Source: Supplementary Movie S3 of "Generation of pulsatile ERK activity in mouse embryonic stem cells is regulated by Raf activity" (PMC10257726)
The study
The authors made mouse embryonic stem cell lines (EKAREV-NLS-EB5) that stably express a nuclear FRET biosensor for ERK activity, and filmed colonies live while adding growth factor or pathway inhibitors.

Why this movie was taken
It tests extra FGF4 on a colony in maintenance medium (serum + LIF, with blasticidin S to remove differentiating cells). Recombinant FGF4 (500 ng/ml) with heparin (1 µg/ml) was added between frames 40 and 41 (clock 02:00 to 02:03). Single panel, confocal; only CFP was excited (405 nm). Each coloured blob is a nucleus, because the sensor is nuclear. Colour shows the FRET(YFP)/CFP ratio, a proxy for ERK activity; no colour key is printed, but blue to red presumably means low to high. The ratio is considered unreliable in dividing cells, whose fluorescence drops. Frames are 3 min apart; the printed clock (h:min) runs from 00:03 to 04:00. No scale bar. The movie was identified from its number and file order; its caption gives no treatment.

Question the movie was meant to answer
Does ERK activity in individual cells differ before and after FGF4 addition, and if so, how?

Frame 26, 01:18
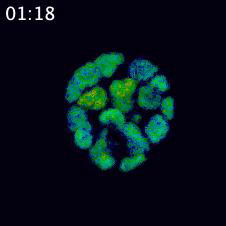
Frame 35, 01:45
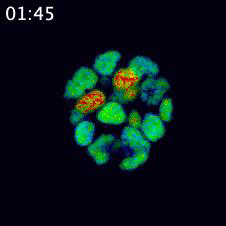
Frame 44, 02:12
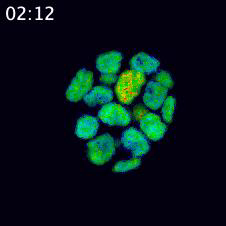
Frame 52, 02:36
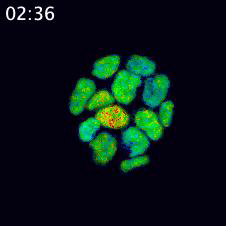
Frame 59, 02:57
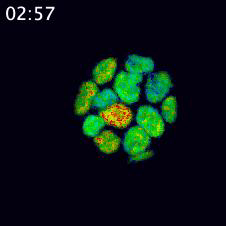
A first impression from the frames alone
Almost all large ERK pulses come from one contact group of three cells, and the small late pulser is probably the early inner neighbour. The frames and notes place nearly every near-maximal pulse of the four hours in three touching inner nuclei. The notes treat the small cell that fires at 02:39-02:42, 03:15-03:18 and 03:51 as a separate cell. It occupies the same place and orientation, between the left rim and the lower inner cell, as the neighbour that fired at 00:09, 01:09 and 01:45-01:51. A continuous nucleus can be followed there through 01:57, 02:03, 02:12, 02:24 and 02:36, so it is probably the same cell with a smaller profile. If so, pulsing is a lasting property of a local group, kept across FGF4 addition, and not a random draw from the colony. A niche, shared lineage, cell-cycle phase or mutual paracrine excitation could explain this (inference). The 'unchanged' pulse time for tracked cells should be recounted with this identity.

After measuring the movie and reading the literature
Three inner cells make nearly all ERK pulses
In one small stem-cell colony, the same 3 of 14 well-followed cells, touching one another in the middle of the imaged slice, made all 19 clear bursts of ERK signalling scored, 9 before and 10 after extra FGF4; the paper's other colonies share the lasting difference between busy and silent cells but not this grouping.

Mouse embryonic stem cells send brief bursts of ERK activity. The reader proposed that in this FGF4 movie almost all large bursts come from three touching inner cells, and that the small late pulser is the early left neighbour. Both parts of the observation hold, in one slice of one colony.

Of 14 nuclei followed for at least 54 frames, three carried all 19 scored pulses: six, seven and six. Even sharing never gave this in 200,000 draws. Smaller sampling discs score 17 in the trio and add doubtful events in one very dark nucleus; looser thresholds add single small peaks elsewhere. Two brief red patches come from poorly sectioned cells. So the word is "almost all".

The left inner nucleus overlaps itself in every frame from 28 to 80, and close-ups show no replacement. That segmentation was seeded from my track, and an unseeded tracker loses the cell, so the identity rests largely on visual continuity; a swap in depth is not excluded. Counted as one cell it pulses three times before FGF4 and three after. The trio makes nine and ten.

The interpretation is only partly supported. Lasting differences between cells are seen here and again in two other movies: pulses are shared unevenly in S1 (p=0.0002) and in S2 before drug (p=0.02). The paper already reports active and inactive cells.

The local-group claim did not survive testing elsewhere. Active cells in S1 share 8 contacts against 7.4 expected (p=0.46), and S2 gives p=0.22, both with little power. In this colony a contact triangle is a 2-5% event and the automatic contact test gives p=0.053, for a pattern noticed beforehand. The trio are also the three deepest nuclei, so contact and depth are confounded. Depth does not predict pulsing generally: AUC is 0.87-0.92 here, but 0.38 in S1 and 0.41-0.61 in S2 and S4. Rim nuclei elsewhere turn red, so the silent rim is not optical. Timing between the three gives no stable lag.

Cause is untested: lineage, cell-cycle phase and niche need markers and 3D. The source paper pools FGF4 responses and finds more pulses, and calls the layout random; its supplementary figures were not available. What remains new is small: one colony where the few active cells are adjacent, interior and unchanged through FGF4. I read it as known lasting cell differences that happen to be grouped here.

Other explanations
1. Interior position or local FGF4 raises pulsing in this colony (20%). For: hot objects are deep, AUC 0.87 before and 0.92 after; paracrine FGF4 reaches first and second neighbours (PMC8602943). Against as a rule: AUC 0.38 in S1, 0.58 in S2 before drug, 0.41, 0.60, 0.61 in S4's colonies before drug (the S4 counts are small, 4-13 hot object-frames). 500 ng/ml FGF4 gave no scored pulse in rim nuclei. The next deepest, BR and RD, are silent, so at most 3 of 5 deep nuclei pulse.
2. Mutual excitation (5%). Lagged correlation: 8 of 9 pair/window tests give p of 0.14 or more; the one at about 0 (L-C, frames 28-80) vanishes in frames 41-80, p=0.86.
3. Lineage or cell-cycle phase (8%, not testable here: no division of the trio was seen, no markers). The paper's statement that daughters did not keep synchronised pulses concerns timing only. Pulsing is known to be commoner early in the cycle (PMC8918804).
4. Rim nuclei unable to show red (under 3%): refuted by red rim nuclei in S1 and by Fig 4E and S4.
Separate challenge to the identity claim, not a rival cause: L swapped for another cell at frames 37-53 (about 5%); continuous in plane, but a swap along z cannot be excluded.

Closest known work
Nearest: PMC10257726 (source, opened): same lasting active/inactive split; layout called random. Left as new: one colony in which 3 of 3 active cells are adjacent and interior and stay the active ones through FGF4.
PMC8918804 (opened, passages): serum+LIF ES cells pulse heterogeneously, some throughout, some never, some switching; pulsing commoner early in the cell cycle. At 20 s sampling 64 of 69 cells pulsed, so silence at 3 min sampling may hide small pulses. No neighbour analysis in the passages read.
PMC8602943 (opened, passages): FGF4 couples nearest and second-nearest neighbours; reporter and fate, not pulses.
PMC6602347 (Deathridge 2019): tried, not in the open collection; known only through the source's summary that ERK dynamics are randomly placed.
PMC7395546 (search abstract only): pulsing and non-pulsing cells among human epidermal stem cells.

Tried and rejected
Contact clustering as a general rule: S1 p=0.46, S2 p=0.22 (tests rest on 17 and 13 automatic tracks, and S2 on 3 active cells, so they have little power). As a check, the same automatic pipeline found the trio in the main movie over frames 1-80 (3 active of 12 tracks, 13 of the 19 pulses) but lost L over frames 28-80 and then gave p=0.35.
Interior position as a rule: fails in S1, no clear preference in S2 and S4.
Coupling in time: not upheld. Optical suppression of the rim: rejected.
C "switching on" at frame 28: not trusted, since C is only a small profile in the plane before. C's 2 before and 4 after is affected by this too.
Display: colours run over a fixed 0.5-1.5 scale in Fig 1A's key, so heights are compressed.

